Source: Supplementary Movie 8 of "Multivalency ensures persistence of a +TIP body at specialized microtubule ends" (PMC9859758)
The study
The authors examine how Kar9, Bim1 and Bik1, three proteins found at microtubule plus-ends in budding yeast (Saccharomyces cerevisiae), interact with one another, and what those interactions do in living cells.

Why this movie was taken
It is the mutant counterpart of a wild-type movie. The cells are kar9-αβγ− bik1Δ: Kar9 carries point mutations in its three self-association interfaces, and the BIK1 gene is deleted. Green is Kar9-mNeonGreen. Magenta is Spc42-mCherry, which marks spindle pole bodies, where microtubules are nucleated. Microtubules themselves are not labelled; the authors use the green-to-magenta distance as a measure of astral microtubule length. Single panel, wide-field imaging at 25 °C; per the methods, both channels were taken simultaneously every 3.5 s and the 17 z-slices (0.3 µm apart) were maximum projected. The printed clock runs from 0.0 to 63.0 s. There is no scale bar in the frames shown.

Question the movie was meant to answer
In this mutant, how does the Kar9 signal behave over time relative to the spindle pole body as astral microtubules change length?

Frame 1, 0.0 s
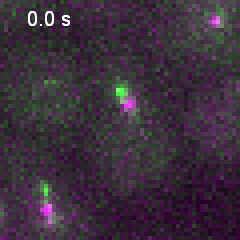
In budding yeast, the spindle pole body sits in the nuclear envelope and nucleates astral microtubules whose plus-ends explore the cytoplasm, growing and shrinking. Kar9 rides these ends through Bim1, the yeast EB1, and from other work it links them to the myosin Myo2, which hauls them along actin cables toward the bud and so aligns the spindle. Bik1, a CLIP-170 relative, also binds at the plus-end. Because Kar9, Bim1 and Bik1 contact one another at several sites, they may form a cohesive multivalent assembly that holds on while the tubulin lattice beneath it turns over. This mutant weakens that network twice, by disabling Kar9 self-association and removing Bik1, so the test is whether Kar9 still stays at the end, especially during shrinkage. Loss of Bik1 by itself also leaves cytoplasmic microtubules short (PMC10130750).

At the start, Kar9 can still concentrate into a focus. In the central cell a bright Kar9 focus lies just off the Spc42-marked pole, with their signals touching, which suggests a short astral microtubule. A much dimmer Kar9 signal sits on the opposite side of that pole. A neighbouring cell carries a weaker Kar9 focus slightly farther from its pole and another dim one behind it, while a third pole has no distinct one. The dim signals could be Kar9 on a second, short microtubule or on the spindle. Since the microtubules are unlabelled, plus-end location is inferred, and one frame cannot say whether they are growing or shrinking.

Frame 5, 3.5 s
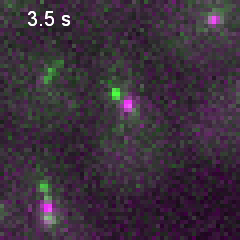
The central cell's Kar9 stays concentrated near the same distance from its pole, so the inferred astral microtubule shows no clear net growth or shrinkage over this interval. The focus shifts sideways around the pole instead, and the faint Kar9 signal that bridged the two is no longer obvious. A short microtubule pivoting at its pole could do this, through thermal motion or a pull on its tip, but a step this small does not tell them apart. In the cell with the weaker focus, Kar9 and Spc42 shift together and their spacing holds, so that focus also persists.

A dim, elongated Kar9 streak is now clearer away from any visible pole, where only a trace lay before. Kar9 may be spread along a microtubule there rather than packed at its tip, or a faint focus may have moved during the exposure. So far the weakened network still holds Kar9 in foci, but shrinkage has not yet tested it.

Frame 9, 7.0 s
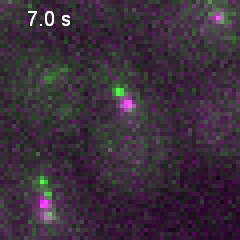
In the cell with the weaker focus, Kar9 now occupies two places along the same side of the pole. The outer focus stays about as far from Spc42 as before, and the faint Kar9 signal between them has sharpened into a second spot. Kar9 could be sitting on the shaft of one microtubule, perhaps shed from a tip that holds it loosely, or it could mark the end of a second, shorter microtubule. The outer focus has not dimmed, so nothing yet shows that it lost Kar9 to the inner spot.

The central cell's focus swings slightly back around its pole at nearly constant distance, which fits a short microtubule pivoting without resolvable length change. The isolated Kar9 streak dims and turns but stays elongated, favouring Kar9 spread along a swinging microtubule over a focus blurred by motion. Fading may reflect Kar9 leaving it, though noise at this signal level leaves that uncertain. No clear shrinkage has tested retention.

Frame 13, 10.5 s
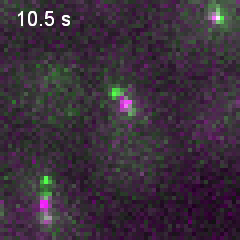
Kar9 now gathers at the third pole, which had no distinct focus at the start. Its signal partly overlaps Spc42 and extends just to one side, so Kar9 is either loading onto a very short new astral microtubule or arriving on one that shrank back. No outlying focus was seen moving in, and a microtubule pointing along the viewing axis would look the same in projection.

In the cell with two Kar9 spots, both persist at similar strength and now lie in one straight line with the pole, while the outer one sits slightly farther out. Kar9 at a tip and on the shaft of the same, slowly lengthening microtubule would give this line, although two microtubules overlapping in projection would too. The central cell's Kar9 keeps its distance while its microtubule probably pivots again, and the faint Kar9 on the pole's far side brightens.

The isolated streak has dispersed into haze, strengthening the case that Kar9 left that microtubule or that the microtubule disassembled. With no pole visible there, its length cannot be followed, so retention during shrinkage remains untested.

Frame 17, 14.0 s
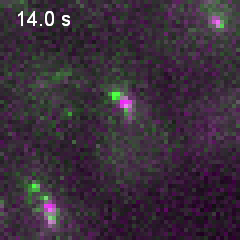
In the cell with two Kar9 spots, the astral microtubule has probably swung around its pole by about 40°: the outer focus sweeps sideways as Spc42 shifts the other way, while their spacing barely changes. Such a swing could come from spindle rotation, thermal motion or a pull on the tip. The outer focus keeps nearly all its Kar9, and the inner spot swings with it along roughly the same line to the pole. Kar9 at both places therefore probably sits on one microtubule, at its tip and along its shaft. Fainter Spc42 signal on the far side, overlapped by Kar9, may be the second pole of a short spindle.

At the third pole, Kar9 overlap weakens to a small adjacent spot, suggesting unstable loading. The isolated streak is faintly elongated again, so its microtubule had probably not disassembled. The central focus holds its distance, leaving retention during shrinkage untested.

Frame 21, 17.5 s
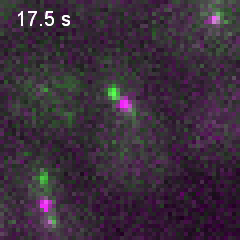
In the cell with two Kar9 spots, the astral microtubule has probably pivoted at its pole. The outer focus swings by roughly 30°, yet its spacing from Spc42 hardly changes in this step. Since the start, though, that spacing has crept up by nearly a third in small increments, so the microtubule is probably growing slowly with Kar9 at its end, unless it is tilting into the image plane. The second Spc42 spot persists on the far side, again with Kar9, supporting a short spindle. The axis between the two poles tilts the opposite way, so rigid rotation of spindle and microtubule together does not explain this swing. Kar9 might instead have appeared on a different microtubule in 3.5 s.

The outer Kar9 is dimmer and the discrete inner spot is gone, replaced by a faint trail toward the pole. Kar9 may be loosening from the tip and spreading along the shaft, although movement during exposure or focus drift could also weaken the focus.

The central cell's Kar9 remains compact, with a slightly wider gap from its pole that is too small to establish growth. At the third pole a weak Kar9 spot persists but now lies on the opposite side of Spc42, as if on a pivoting or different short microtubule. The isolated streak returns to haze. No clear shrinkage has occurred.

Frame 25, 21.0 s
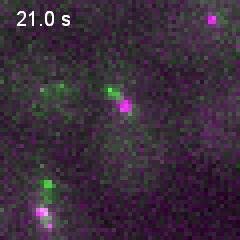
In the central cell, Kar9 is now spread along the inferred astral microtubule instead of packed at its end. The compact focus has stretched into a short, dimmer streak pointing at the pole, with its brightest point at the outer end. That end lies about a pixel or two farther from Spc42, which suggests slight growth with some Kar9 left on the shaft, but a tip moving during the exposure would also stretch the signal.

In the cell with the short spindle, the outer Kar9 swings back by about 20° at nearly constant distance from its pole, while both poles shift the same way. The Kar9 trail to the pole sharpens yet the outer focus has not dimmed further, weakening my suggestion of progressive loosening. Kar9 near the second pole now lies mostly between the poles, so it may be a microtubule projected over the spindle rather than pole-bound protein.

The third pole has lost its remaining Kar9 overlap, supporting unstable loading there. Retention during shrinkage remains untested.

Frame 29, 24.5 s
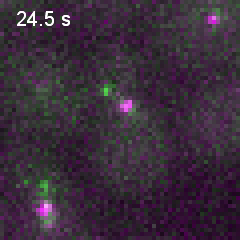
The central cell's astral microtubule is probably growing. Its Kar9 peak lies farther from the pole again, the third outward step in a row, and only faint Kar9 now spans the gap between the two. The Kar9 streak has contracted to a small outer focus with about a third less signal, so the dense shaft-side Kar9 was short-lived or partly motion blur. If the fading is real, Kar9 is leaving even without shrinkage, as expected if weakened contacts let molecules exchange off the end, although defocus could also dim it.

In the cell with the short spindle, the opposite may be starting: the outer Kar9 sits about a sixth closer to its pole and is dimmer and more ragged. That could be Kar9 lost from a shortening end, but most of the approach comes from the pole moving toward the focus, so tilt could explain it.

Weak Kar9 returns at the third pole, again suggesting unstable loading, while the isolated streak disperses into haze.

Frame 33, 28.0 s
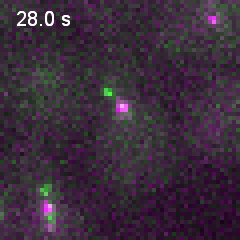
In the cell with the short spindle, an astral microtubule is probably shortening while still carrying some Kar9. The outer Kar9 comes about a quarter closer to its pole, and this time most of the closing comes from Kar9 moving inward rather than from the pole. Its signal has drawn into a compact, still modest patch, so this first plausible shrinkage brings no abrupt loss; tilt toward the viewing axis remains possible. Kar9 between the two poles sharpens into a spot, perhaps on a microtubule projected over the spindle.

In the central cell, the gap narrows by about a fifth, more because the pole moves toward the focus than because Kar9 retreats, so the growth there may only have paused. Kar9 is compact and brighter again but still well below its strength at the start, which fits fluctuating occupancy or a partial return to focus.

The third pole loses its weak Kar9 again, while the isolated signal remains haze.

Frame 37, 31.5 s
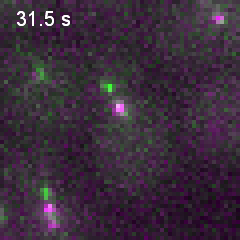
In the cell with the short spindle, the astral microtubule is probably still shortening, with Kar9 still at its end. The outer Kar9 moves inward slightly while the near pole barely moves, the third approach in a row, and the gap has now shrunk by more than two fifths over about 10 s. Its signal has tightened into a small, slightly brighter focus, so the earlier dimming was not progressive loss. If this is real shrinkage, the weakened network can hold Kar9 through a modest, slow retreat. The spacing between the two poles has not clearly changed, so the spindle shows no sign of tilting, but the microtubule alone could still be tilting. The Kar9 spot between the poles has faded to a faint overlap without disappearing, so occupancy there fluctuates.

The central cell's microtubule probably pivots by about 20°, as Kar9 and Spc42 shift in different directions while their spacing changes little. Kar9 there stays bright.

The isolated haze gathers into a weak focus, so Kar9 has not left that site permanently. Faint Spc42 signal lies right beside it, so a dim or out-of-focus pole may anchor a microtubule there. Faint Kar9 may again overlap the third pole.

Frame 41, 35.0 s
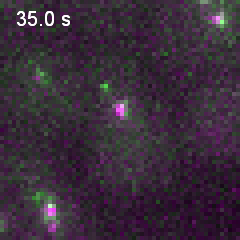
In the cell with the short spindle, Kar9 loses its single compact focus just after the apparent retreat. A dimmer, elongated patch now lies off to one side, while more Kar9 appears close to and overlapping the near pole. The end may have shrunk to the pole with part of its Kar9, leaving the patch on a second microtubule, or Kar9 may have come off the end and spread along the shaft. Both poles shift together with little change in spacing, so added tilt is not an obvious cause. My suggestion that the weakened network holds Kar9 through shrinkage is therefore less secure.

In the central cell, Kar9 lies just over a pixel farther from its pole, mostly because Kar9 itself moved. That fits slight growth or a swing into the image plane, but the focus is smaller and dimmer, so occupancy there still fluctuates.

Kar9 returns clearly beside the third pole, again suggesting intermittent loading, and the isolated focus stretches back into a streak.

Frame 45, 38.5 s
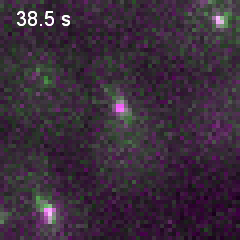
In the central cell, Kar9 has lost its compact focus within one 3.5 s interval, the clearest such loss so far. Only a faint trail remains, running from near the old focus site to the pole, while the Kar9 that has long sat on the pole's far side persists. The astral microtubule may have kept most of its length while Kar9 left its end or spread along the shaft, or it may have shrunk and left Kar9 behind. The focus had already lost more than half its starting signal before this, so the end was holding less Kar9 when it broke up. Spc42 stays bright, so general defocus is an unlikely cause, though the tip may have moved during the z-stack.

In the cell with the short spindle, the separate second Spc42 spot merges into one elongated signal. This suggests the spindle tilted, since such rapid true shortening is unlikely, and it further weakens my earlier shrinkage reading. Kar9 there forms a streak continuous with the pole.

Beside the third pole, Kar9 spreads into a broader patch without clear loss, and the isolated streak is reduced to a small spot. Kar9 occupancy looks unstable, but its cause remains unresolved.

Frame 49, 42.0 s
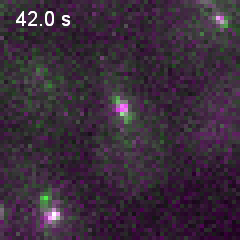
In the cell with the short spindle, Kar9 has packed back into a compact focus where it was a diffuse streak 3.5 s earlier. The focus is bright and lies at about the outer end of that streak, so Kar9 can still reload onto an inferred microtubule end. Bim1 binding at a growing tip probably suffices for this, although a second microtubule swinging into view could look the same. Kar9 also overlaps this pole strongly.

In the central cell, the faint outer trail has gone. A weak Kar9 spot now lies close to the pole on the side where the focus had been, and the long-standing Kar9 on the far side brightens, so Kar9 flanks the pole closely. The gap on the original side has fallen to less than a third of its value at 35.0 s. This favours shrinkage of the inferred microtubule toward the pole over Kar9 simply leaving a long one, with the end losing its bright focus before the remaining Kar9 appeared near the pole. Tilt, or two short microtubules reloading independently, remain possible.

Kar9 beside the third pole tightens into a small spot, and the isolated signal splits into faint remnants.

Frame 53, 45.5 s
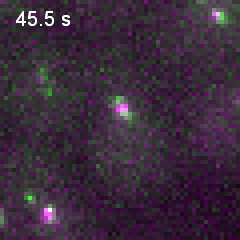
In the cell with the short spindle, the astral microtubule has probably grown slightly while swinging about 25° around its pole, with Kar9 still packed at its end. The focus moves about four pixels and ends roughly a pixel farther from Spc42, whose own shift is much smaller. The Kar9 that joined focus to pole has gone, leaving a clear gap, so shaft-associated Kar9 again proves short-lived while the end keeps its focus. A pull on the tip or thermal pivoting could drive the swing, and part of the added length could be a tilt into the image plane.

The central cell shows no regrowth: Kar9 stays close to the pole on both sides, which makes two short microtubules somewhat more likely. Beside the third pole, Kar9 brightens and follows the pole as it shifts, so its loading there now looks more sustained than my earlier "unstable" reading. The isolated remnants realign as a streak, suggesting that microtubule survived and Kar9 occupancy fluctuates along it.

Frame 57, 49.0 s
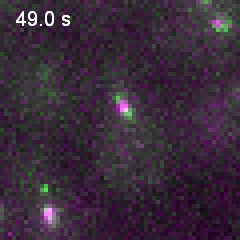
In the cell with the short spindle, the astral microtubule probably swings again by about 40° around its pole while Kar9 stays packed at its end. The Kar9 focus moves between four and five pixels in 3.5 s, yet Spc42 hardly shifts and their spacing remains just over six pixels. A nearly fixed radius fits a pivoting microtubule better than growth or shrinkage; a pull on the tip or thermal motion could drive it. So even this weakened network can carry Kar9 through a large swing, which is a different test from holding on as the end shortens.

In the central cell, Kar9 still flanks the pole closely on both sides, now in one straight line, again favouring two short microtubules with no regrowth. Beside the third pole, Kar9 follows the moving pole but spreads into a ragged patch about a pixel farther out, through slight growth or Kar9 spreading along the shaft. The isolated streak fades to haze, another fluctuation in Kar9 occupancy or focus.

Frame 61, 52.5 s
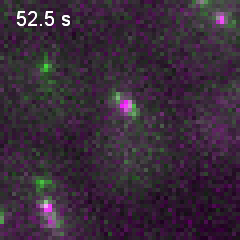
In the cell with the short spindle, Kar9 loosens at the astral microtubule's end without clear shortening. Its compact focus becomes a dimmer, ragged patch, but that patch stays about as far from the near pole because Kar9 and Spc42 shift together. Kar9 therefore seems to spread or partly leave while the microtubule keeps its length, as expected if weakened contacts hold it loosely, though movement during the exposure could also smear the focus. The second Spc42 spot separates again, supporting tilt as the reason the poles merged earlier. Kar9 now marks the near pole and lies just beyond the far one, perhaps on short microtubules there.

The central cell's Kar9 still flanks its pole while both signals weaken, and the line through the two sides turns by about 20°, with no clear regrowth. Beside the third pole, Kar9 almost vanishes while Spc42 stays bright, ending a bout of loading that had lasted since about 35.0 s. The isolated haze gathers into a focus with a faint tail, showing Kar9 can reconcentrate there.

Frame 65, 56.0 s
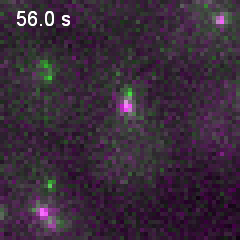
In the cell with the short spindle, Kar9 has packed back into a compact focus after 3.5 s as a ragged patch, so its loosening was transient, or partly blur, rather than the start of complete loss. The inferred astral microtubule swings about 25° and the gap to the near pole widens by about an eighth. Because the pole retreats while Kar9 moves mainly sideways, this fits a pivot with tilt or slight growth. The axis between the poles turns the opposite way, so rigid rotation does not explain the swing. Kar9 on the near pole fades to a weak flanking signal.

In the central cell, Kar9 becomes lopsided: one focus brightens at nearly the same distance from a stationary pole, while the far-side signal dims but stays detectable. One short microtubule probably pivoted by more than 50° while the far side lost some Kar9, though Kar9 loading onto a different microtubule is possible.

Kar9 remains faint at the third pole, and the isolated focus stretches out again. None of this clearly tests retention during shrinkage.

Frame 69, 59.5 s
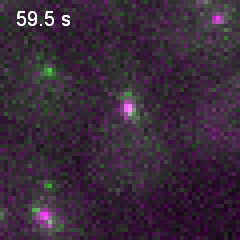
In the central cell, Kar9 redistributes again between the two sides of the pole. The brighter focus dims at almost the same distance from Spc42, while the far-side Kar9 strengthens, overlapping the pole and trailing just beyond it. Both sites therefore persist and only their share of Kar9 changes, which fits exchange of Kar9 at two places near the pole rather than a change in microtubule length.

In the cell with the short spindle, Kar9 still marks the inferred end, slightly farther from the near pole than before, but the focus is smaller and dimmer. With no inward movement, this fits Kar9 exchanging off a stable end, or slight defocus, rather than shrinkage. Kar9 brightens beside the near pole, perhaps on a separate short microtubule, since it lies off the line to the outer focus.

The isolated streak gathers into a compact focus. The third pole has no convincing adjacent Kar9 spot. Occupancy fluctuates at several sites, but this interval shows no clear shrinkage to test retention.

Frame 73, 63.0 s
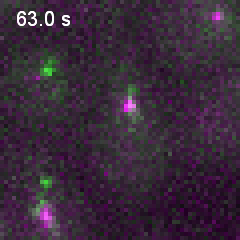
In the cell with the short spindle, Kar9 is refilling the end of the inferred astral microtubule. The outer focus becomes larger and brighter and now lies farther from the near pole than at any earlier time, so its dimming at 59.5 s reflected exchange or defocus, not lasting loss. Since Kar9 refocused there at 42.0 s, the gap has nearly doubled, which fits sustained regrowth with Kar9 riding the end. Kar9 beside the pole now reaches toward that focus as a faint, broken trail. My suggestion of a separate short microtubule there is therefore weaker; Kar9 may lie along the same shaft, though two overlapping microtubules would look alike.

In the central cell, Kar9 stays on both sides of the pole but is dimmer and more drawn out, with no resolvable length change. The isolated focus strengthens, while the third pole still lacks distinct Kar9.

Over the movie, the weakened network repeatedly re-forms Kar9 foci, but their occupancy fluctuates. The central cell's loss at 38.5–42.0 s remains the best candidate for failed retention during shrinkage, unproven without labelled microtubules.

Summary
Astral microtubules grow from spindle pole bodies, and Kar9 rides their plus-ends through Bim1. Here Kar9 cannot self-associate and Bik1 is absent, yet Kar9 still forms foci, so Bim1 binding probably suffices to load it. In the central cell, a bright Kar9 focus stayed near its starting distance from the pole until 17.5 s, then moved outward in unequal steps until the gap had nearly doubled by 35.0 s. Its Kar9 signal fell by more than half over that time. The focus was gone at 38.5 s, and from 42.0 s weaker Kar9 lay close to the pole on both sides; the far-side Kar9 had been present dimly from the start. In the cell with the short spindle, the Kar9–pole gap grew by about 40% until 21.0 s, then shrank to just over half of that by 31.5 s. The focus broke up at 35.0–38.5 s, re-formed at 42.0 s, swung widely, and reached twice its shortest distance by 63.0 s, fluctuating in brightness. Kar9 loaded at the third pole in two main bouts (about 10.5–17.5 s and 35.0–49.0 s), while the isolated signal alternated between focus, streak and haze.

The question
The movie answers partly. Kar9 follows inferred ends while they lengthen or pivot, but its occupancy is unsteady. Two candidate shrinkage episodes bear on retention. In the short-spindle cell, a Kar9 focus survived an apparent retreat (21.0–31.5 s), then broke up at 35.0 s. In the central cell, the outer focus was lost at 38.5 s and only weak Kar9 remained near the pole at 42.0 s. The wild-type companion movie behaves differently: its gap widens by about two thirds, then falls by more than half from 45.5 to 77.0 s, and the Kar9 focus never breaks up, with brightness varying by only about a fifth. Together these suggest that the weakened network holds Kar9 poorly, most clearly around shortening, although Kar9 also drained from the central cell's end while it lengthened. Tilt, defocus and second microtubules remain possible, focus loss also removes the length readout itself, and one cell of each kind is not a statistical comparison.

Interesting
First, Kar9 lies on both sides of the central cell's pole throughout; the far side is dim at first and becomes comparable or stronger at 42.0–49.0 s, just after the outer focus is lost. Kar9 freed from one end may have reloaded near the pole, or a second pole or spindle may be unresolved there. Two-sided Kar9 is not by itself a mutant trait: Kar9 was asymmetric in only 59% of wild-type spindles in one study (PMC7895971). Confidence is low to moderate; labelled tubulin and old-pole marking would test it.

Second, in the short-spindle cell the Kar9 focus swung by up to about 40° per 3.5 s at nearly constant distance (10.5–14.0 and 45.5–49.0 s), not matched by the spindle axis where both poles could be resolved. In other work, pivoting is driven largely by the Kar9 pathway, and is several-fold weaker and consistent with thermal motion without Kar9 (PMC3983083). Swings this large exceed what that thermal motion would usually give, so some Myo2 pulling probably survives in this mutant, unless Kar9 hopped between microtubules. I am fairly sure of the swing, not of its cause; disrupting actin or blocking Kar9–Myo2 binding would separate them.

Third, the isolated Kar9 repeatedly gathered and dispersed, ending as its brightest focus (63.0 s). A faint Spc42 signal recurs beside it, clearest at 31.5–45.5 s and again at 63.0 s, so it probably belongs to a dim or out-of-focus pole, with Kar9 on that pole's microtubules. A detached microtubule or a microtubule-free cluster is less likely but not excluded. Confidence is low to moderate; cell outlines, labelled tubulin and nocodazole would distinguish these.

